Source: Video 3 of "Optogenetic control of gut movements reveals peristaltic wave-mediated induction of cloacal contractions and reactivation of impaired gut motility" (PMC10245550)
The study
The authors electroporate light-gated channel genes into the tissue that forms the gut muscle layer of chicken embryos, then film the dissected gut at embryonic day 12 under focal blue light, to study how movements of the hindgut and the cloaca (the posterior orifice of the gut) are related.

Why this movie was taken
The hindgut-cloaca muscle layer expresses ChR2(D156C)-mCherry, a blue-light-opened cation channel. The greyscale view shows gut shape and movement; brightness is not described as an activity signal. The white rod outlines the optical fibre (250 µm diameter), aimed at the middle of the hindgut. The cloaca is at the hindgut's posterior end. Filmed at two frames per second, before (control) and during irradiation: 20-ms pulses at 5 Hz for 2 s, once per minute. The clock is min:sec, reading 00:00 at first and 02:46 at last; whether it restarts between parts is unsure. No scale bar in the frames shown.

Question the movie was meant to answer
Do movements of the hindgut and cloaca differ between the control and irradiation periods, and if so, where and when?

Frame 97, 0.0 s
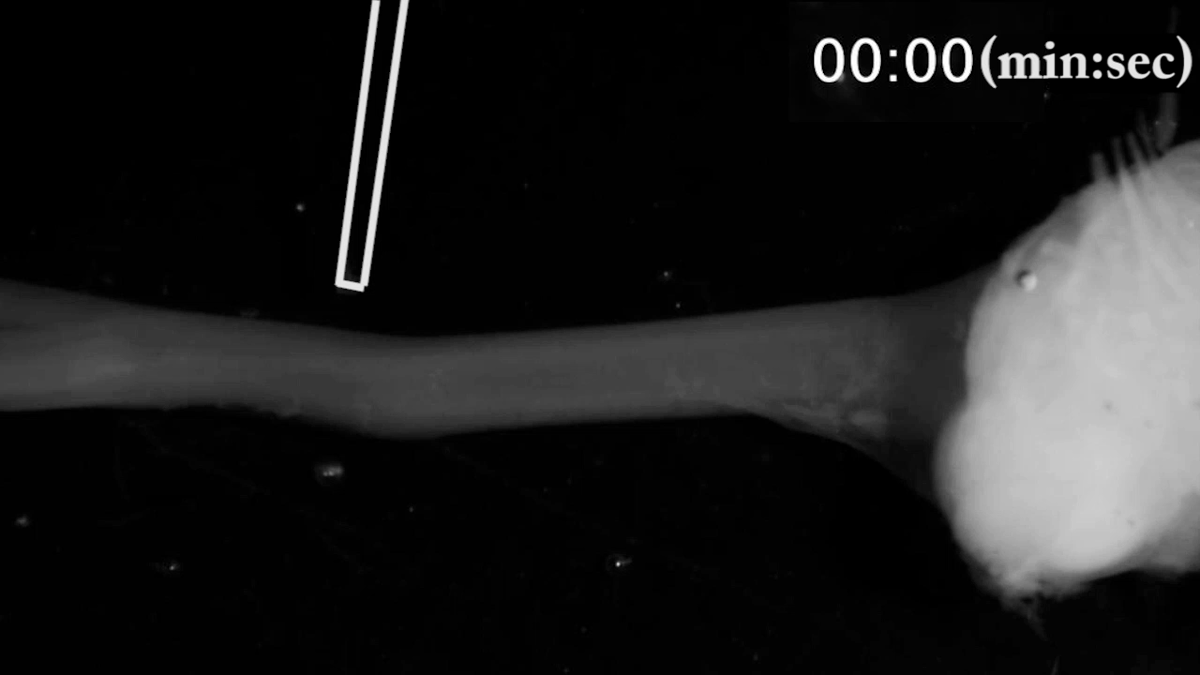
The embryonic day 12 hindgut lies relaxed or only weakly toned, a nearly even tube that flares where it joins the cloaca, here probably within the bulky posterior tissue that still carries feather-like filaments. Its wall shows no deep constriction, and the slight bend and gentle taper near the fibre could simply be resting shape. One frame cannot show whether a shallow wave is passing, or what the cloaca's inner muscle is doing beneath the opaque tissue.

In younger chick guts, waves persist without neural firing and need calcium entry (PMC5319669): circular smooth muscle depolarises and shortens, and the constriction travels as neighbouring muscle cells and interstitial cells of Cajal, the pacemaker-like cells, pass on excitation. By day 12 enteric neurons already help set where waves start, at least in the jejunum, though not how often (PMC8874353). In other day 12 guts, hindgut waves run mostly toward the cloaca, and the cloaca contracts sharply as they arrive, drawing the hindgut with it (PMC8874353).

The electroporated muscle layer carries ChR2(D156C), a slow-closing variant, so brief blue pulses should let cations in and depolarise the cells long enough to trigger contraction. With the fibre aimed at mid-hindgut, well away from the cloaca, the experiment asks whether a locally started contraction spreads and whether the cloaca responds. The opening, pre-light period should show the gut's spontaneous rhythm, the baseline for judging any light-evoked movement.

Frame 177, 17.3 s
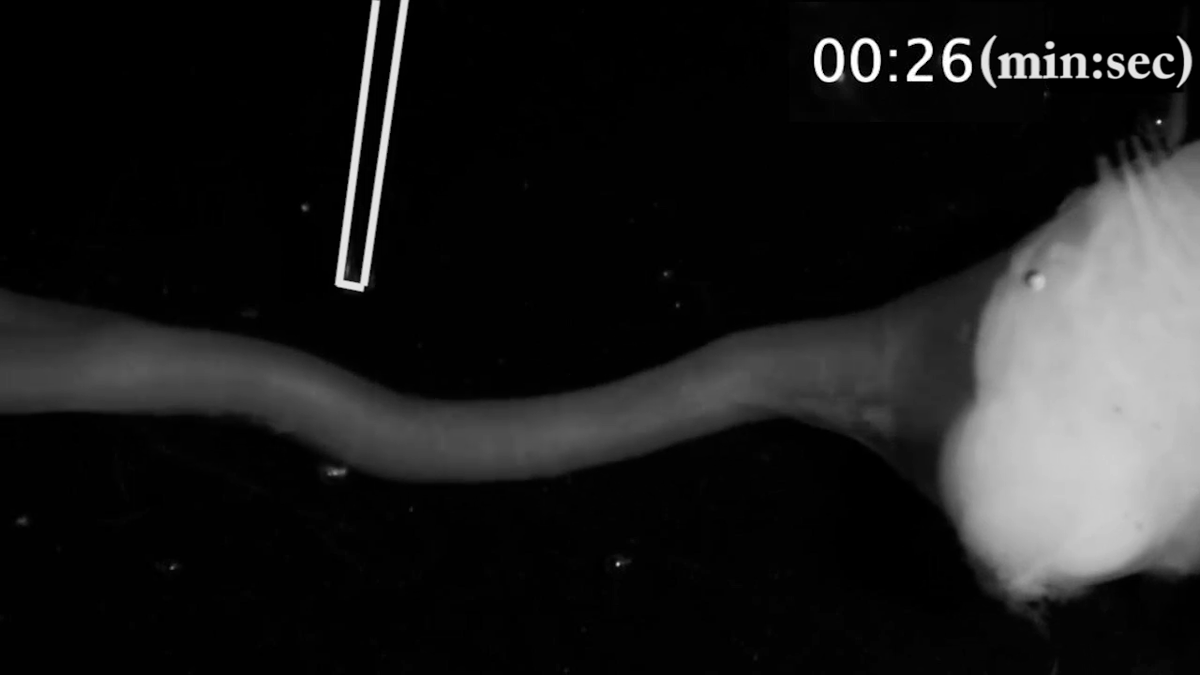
The hindgut ends at least 13 s of rest with a wave of circular-muscle contraction travelling toward the cloaca. By 00:17 the wall has narrowed just upstream of the fibre, while the segment beyond is still relaxed; by 00:22 the narrowing has passed the fibre, and by 00:26 it nears the cloacal junction. The wall thins by about a fifth and the front moves at very roughly half a millimetre per second, if the fibre outline is to scale. The narrowed stretch is long, so cells upstream probably stay shortened as the front moves on.

The tube bows sideways as it thins, probably because squeezing a nearly constant volume of tissue lengthens it between restrained ends. The posterior tissue shifts slightly away from the gut, which fits a passive push and is not yet evidence of cloacal contraction. One-sided longitudinal contraction could also add to the bend.

This part is titled as the pre-light period, and narrowing appears upstream before the targeted segment, so this is a spontaneous wave, probably myogenic.

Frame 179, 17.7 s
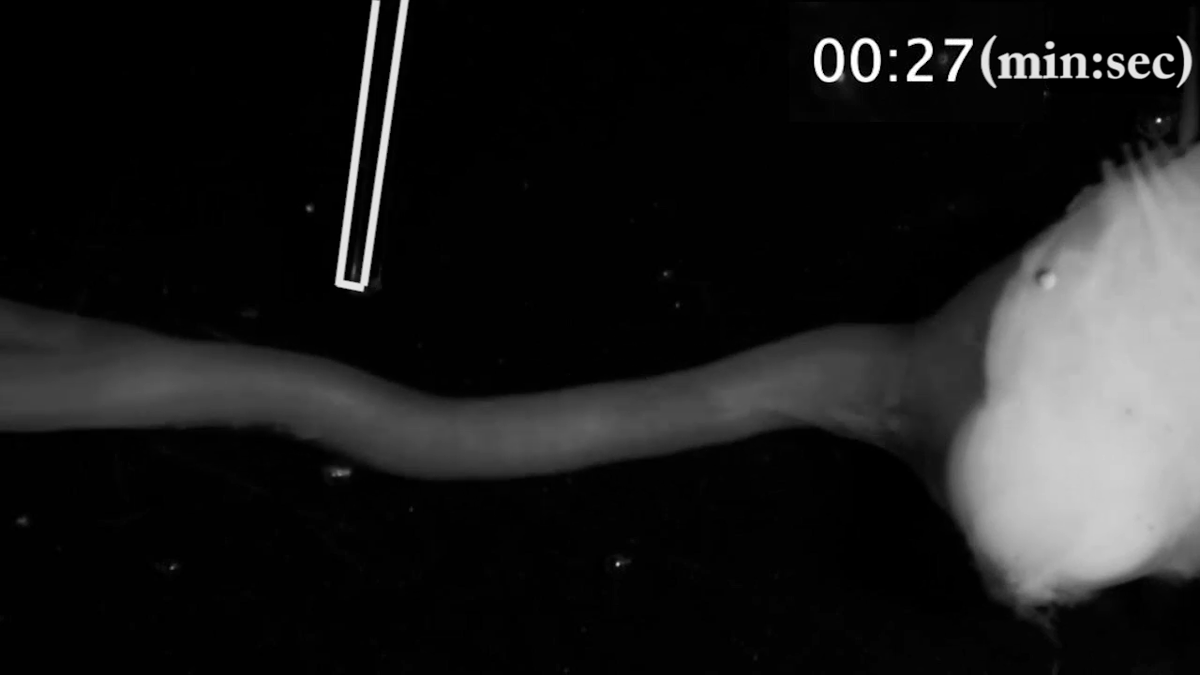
The contraction wave has now reached the hindgut-cloaca junction, and the cloacal end begins to draw in within about a second. The smooth flare seen at 00:26 narrows at its base, and by 00:27 it has a distinct notch on one flank, with a smaller inward shift on the other. The last stretch of hindgut thins slightly too, so circular muscle there is probably shortening as excitation arrives from upstream.

The junction moves posteriorly further than the bulky tissue behind it, so the translucent cone between them shortens. The whole visible hindgut starts to slide the same way, roughly 0.2 mm in under a second if the fibre outline is to scale, and the far upstream wall moves somewhat less than the distal wall. Lengthening of the visible tube would not carry its upstream part along, so a pull from the cloacal end is the likelier cause. In other day 12 guts the cloaca contracts acutely as a hindgut wave arrives and drags the hindgut after it (PMC8874353). This movie shows only the outer wall, so the cloacal muscle's own shortening is inferred.

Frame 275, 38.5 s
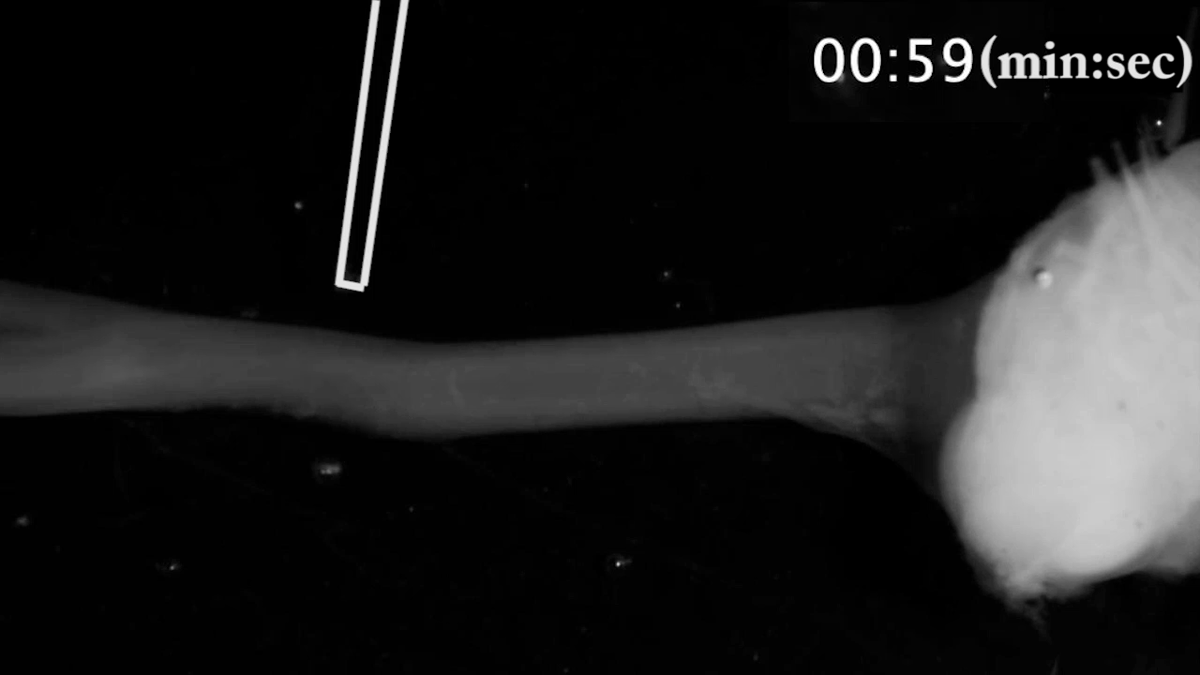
The cloacal end closes and holds before the hindgut recovers. From 00:27 to 00:30 the visible hindgut slides toward the cloaca, beside the fibre by roughly 0.6 to 0.8 mm if the fibre outline is to scale. The sideways bow is pulled nearly straight and the cone collapses to a narrow neck crossed by a dark band. The neck, about 40% narrower than at rest, stays drawn in from about 00:29 to 00:35. The early notch vanishes because the whole flare has narrowed.

The far upstream wall advances less than the wall beside the fibre, as expected of a tube pulled from its posterior end. With cloacal contraction known to draw the hindgut at this age (PMC8874353), active shortening of cloacal muscle is the likeliest cause. The posterior tissue is carried the same way by about a third as much, so the puller must be anchored farther back, or some push remains.

Recovery starts at about 00:35: the hindgut slides back upstream and the tube widens, most of it by 00:48. The neck is about half reopened by 00:44 and still slightly narrow at 00:59. This pace fits calcium being cleared and crossbridges letting go. No second constriction begins, so the spontaneous wave is followed by quiet.

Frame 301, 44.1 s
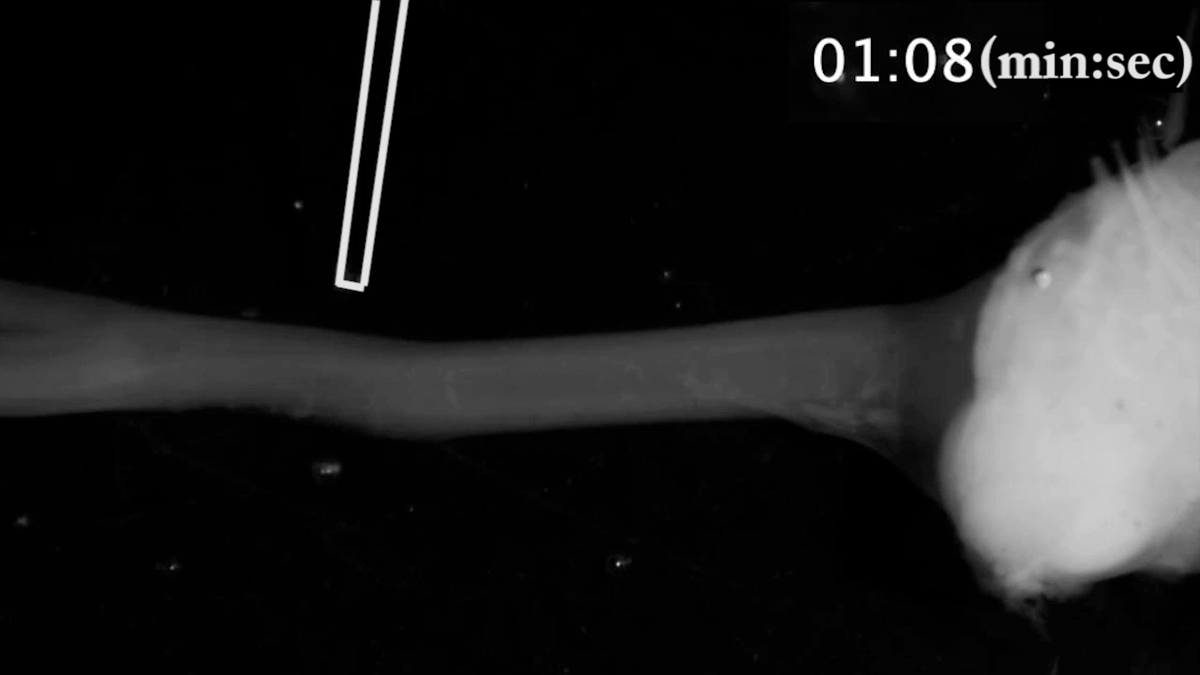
The hindgut stays in its quiet phase between waves. From 00:59 to 01:08 its circular muscle starts no new constriction, either beside the fibre or upstream. The cloacal flare keeps a smooth outline and is only finishing its slow reopening. About 40 s have now passed since the wave reached the junction, so this gut can rest much longer than the several seconds its wave took to travel.

The pacemaking and muscle cells are probably below the threshold for a propagating contraction; small electrical or calcium events that do not shorten the wall would not show here. The cloaca's quiet alongside the hindgut agrees with its closure having depended on the arriving wave, although one episode cannot establish coupling.

No local twitch appears under the fibre, as expected in this pre-light period, when no light marker is shown.

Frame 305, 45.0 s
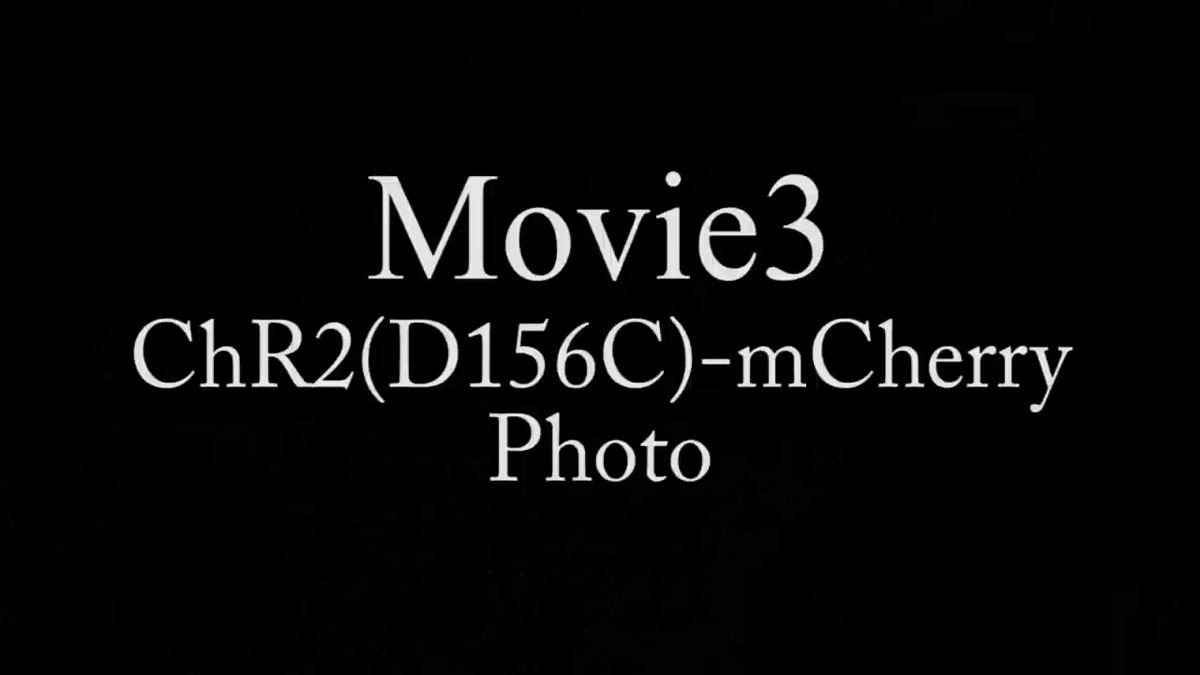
The gut is out of view at this point, because a title reading "Photo" replaces it, so nothing can be said about its muscle over this interval. The card opens the irradiation period, after the part titled "Pre-Photo". The unstimulated baseline is therefore one spontaneous wave toward the cloaca, the closure of the cloacal end as it arrived, and quiet to the end of the filmed control.

If the channel drives the muscle, each 2-s pulse train should depolarise expressing cells near the fibre, and circular muscle there should narrow first, without a wave arriving from upstream. Spread in both directions would point to excitation passing between coupled cells beyond the lit spot, and would be unusual for day 12 hindgut, whose natural waves run mostly toward the cloaca (PMC8874353). Cloacal movement before any wave reaches the junction would instead suggest a faster route, neural or mechanical. Repetition at one-minute intervals would separate evoked contractions from chance spontaneous ones.

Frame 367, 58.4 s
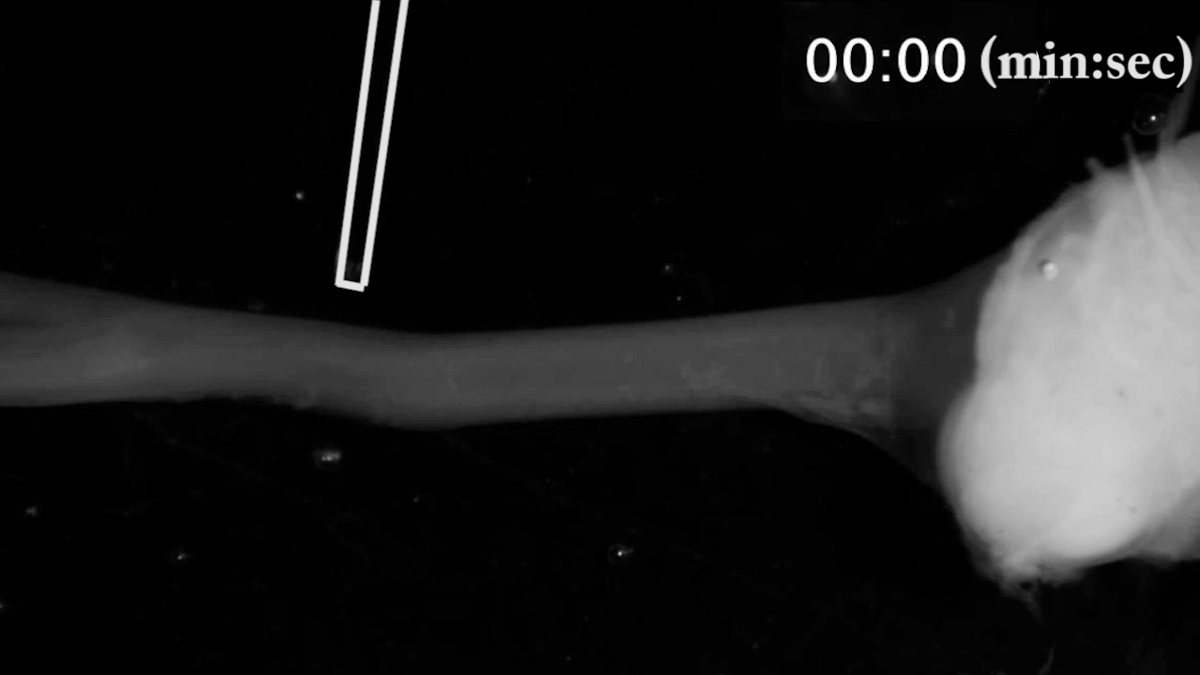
The hindgut begins the irradiation period near rest, much as it began the control: circular muscle holds an almost even tube, with only a gentle taper and bend near the fibre. The wall has no deep constriction, and the cloacal junction keeps a smooth, wide flare without the notch that appeared as the control wave arrived. The taper might be an early contraction, but a similar shape at the start of the control makes resting form more likely.

The clock restarts at 00:00, so the unfilmed gap is unknown. The pacemaking cells could be early or late in their spontaneous cycle, and the control's 40 s of quiet cannot be carried forward to predict when the next natural wave is due.

Nothing here shows whether a light pulse has been given. The useful test is where narrowing starts: beside the fibre if ChR2(D156C) depolarises the local muscle enough, or upstream if another spontaneous wave arrives.

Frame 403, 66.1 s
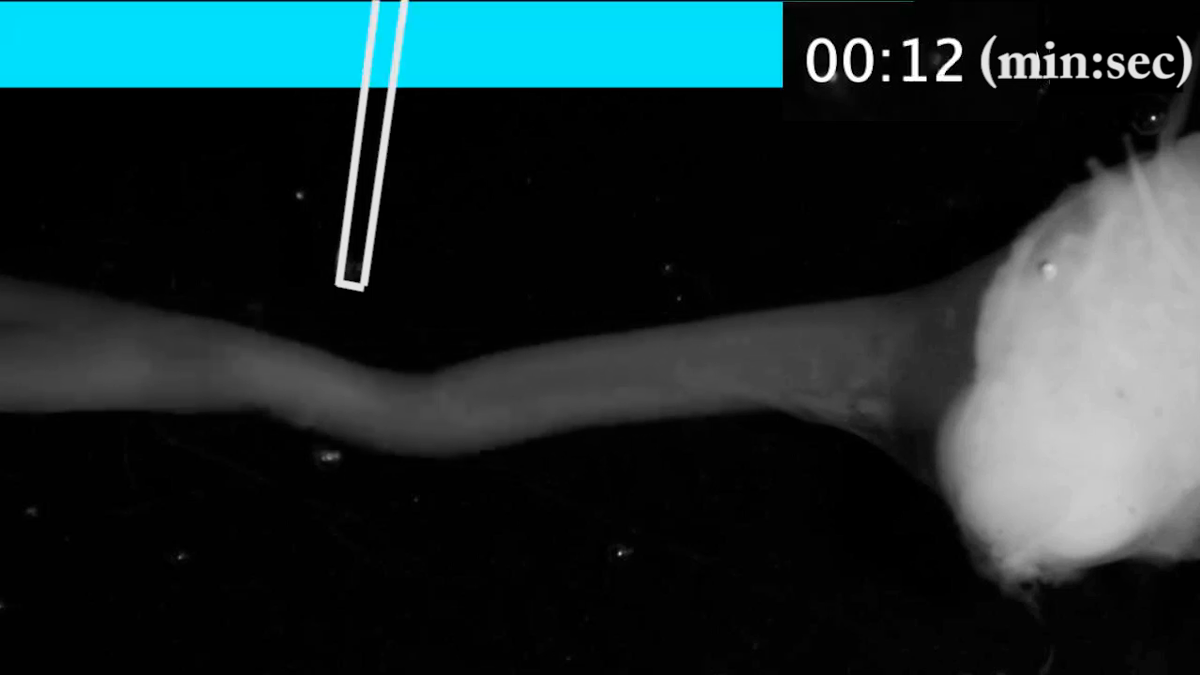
The lit hindgut muscle now contracts, apparently driven by the channel. The wall holds its resting shape from 00:00 to 00:08 and is still unchanged at 00:10, when light falls on its fibre-facing side. By 00:12 the segment beside and just beyond the fibre has thinned moderately and bent sharply away from it. The upstream wall has not narrowed and may be slightly fuller, so no wave arrived from there, unlike in the control. The quiet before the light and the delay of about 2 s or less fit cation entry through ChR2(D156C), depolarisation and calcium-driven shortening of circular muscle, although one trial cannot exclude coincidence.

The bend is concave toward the fibre, which could mean that longitudinal muscle shortened more on the lit side. Buckling as the squeezed tube lengthens, exaggerating its resting bend, would look similar.

The cloacal flare and posterior tissue have not visibly moved, so the early response is local, with no immediate cloacal reaction.

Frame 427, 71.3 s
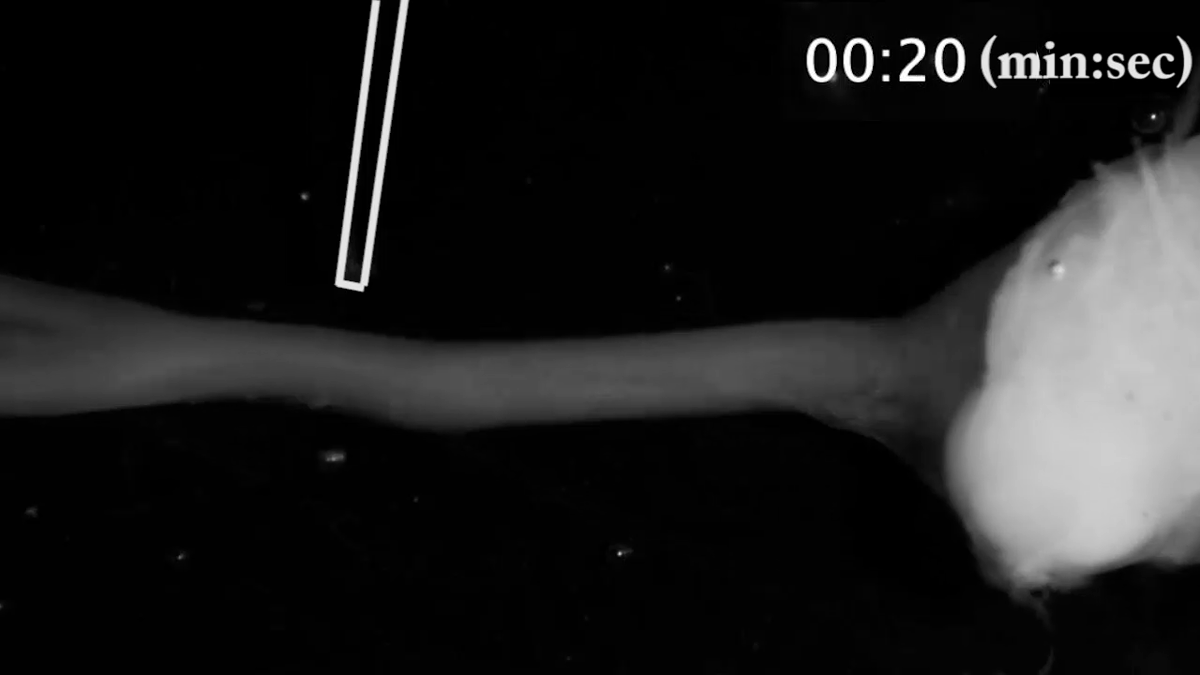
The light-evoked contraction now spreads both ways from the lit muscle, showing that excitation passes beyond the cells under the fibre. From 00:12 to about 00:17 the upstream wall narrows progressively away from the fibre, while the other front moves toward the cloaca, reaching the junction by about 00:19 to 00:20. The control wave came only from upstream, so this pattern strongly favours a start at the lit site. Spread continues after the light marker disappears, as expected if electrically coupled muscle and probably interstitial cells of Cajal regenerate the signal.

The two fronts are unequal. Toward the cloaca the wall thins by nearly a fifth along the whole path; upstream it thins by less than a tenth, and the front fades roughly 1.5 mm from the fibre if the outline is to scale. Beyond that point the wall first swells, perhaps from displaced contents, then returns near its resting width without contracting.

The bend travels with the cloacal front and then flattens, so shortening fixed to the lit side no longer explains it well; uneven tension at the moving front is likelier. The cloacal flare tightens at its base, notching on the fibre-facing flank, only as the front arrives, and the posterior tissue shifts slightly away, as in the control.

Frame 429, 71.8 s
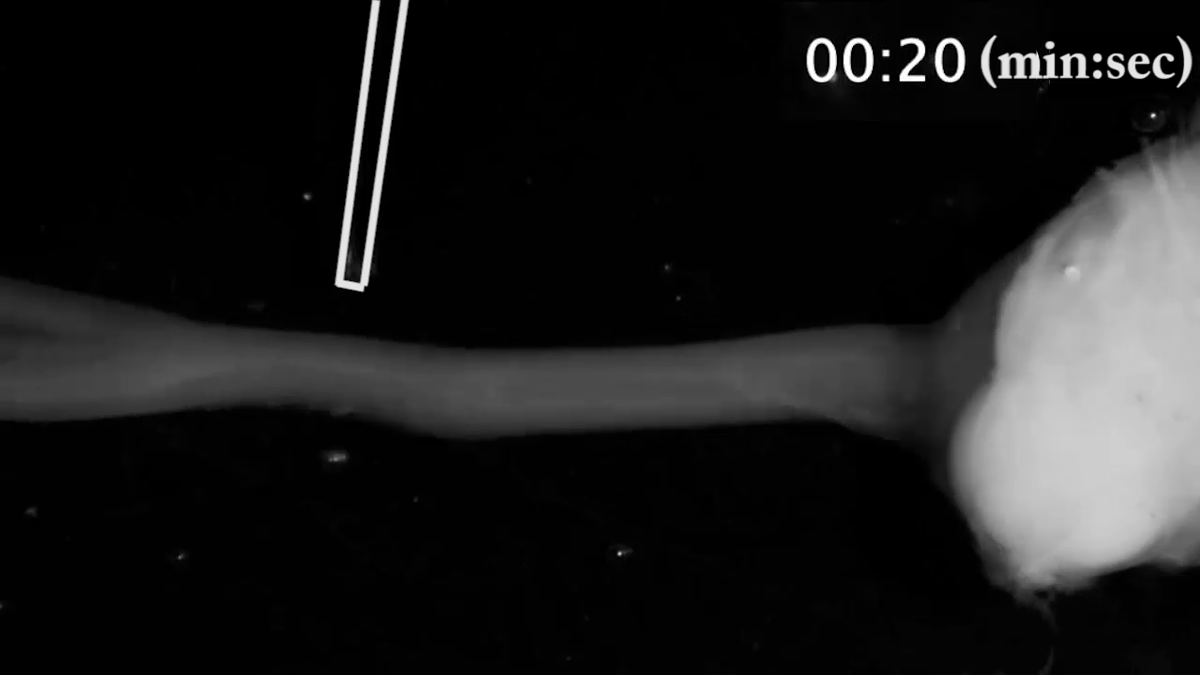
The cloacal end now draws in abruptly as the contraction wave arrives, about 10 s after the light. Within less than a second the flare begins closer to the cloaca, its base narrows, and a darker transverse band appears at the boundary. The fibre-facing notch shifts posteriorly with it, and the cloacal cone becomes shorter and rounder on that flank.

The whole visible hindgut slides toward the cloaca at the same moment, by roughly 0.2 mm if the fibre outline is to scale, and the distal wall moves more than the far upstream wall. The tube does not thin further as it moves, so lengthening under circular contraction cannot explain the slide; the gut behaves as if pulled from its posterior end. That fits cloacal muscle shortening when the hindgut wave reaches it, as reported in other day 12 guts (PMC8874353). The posterior tissue moves the same way but less, so the muscle must be anchored farther back, or some push is added.

The movement comes with the wave rather than the pulse, as in the control, so a wave-dependent cloacal response still fits best.

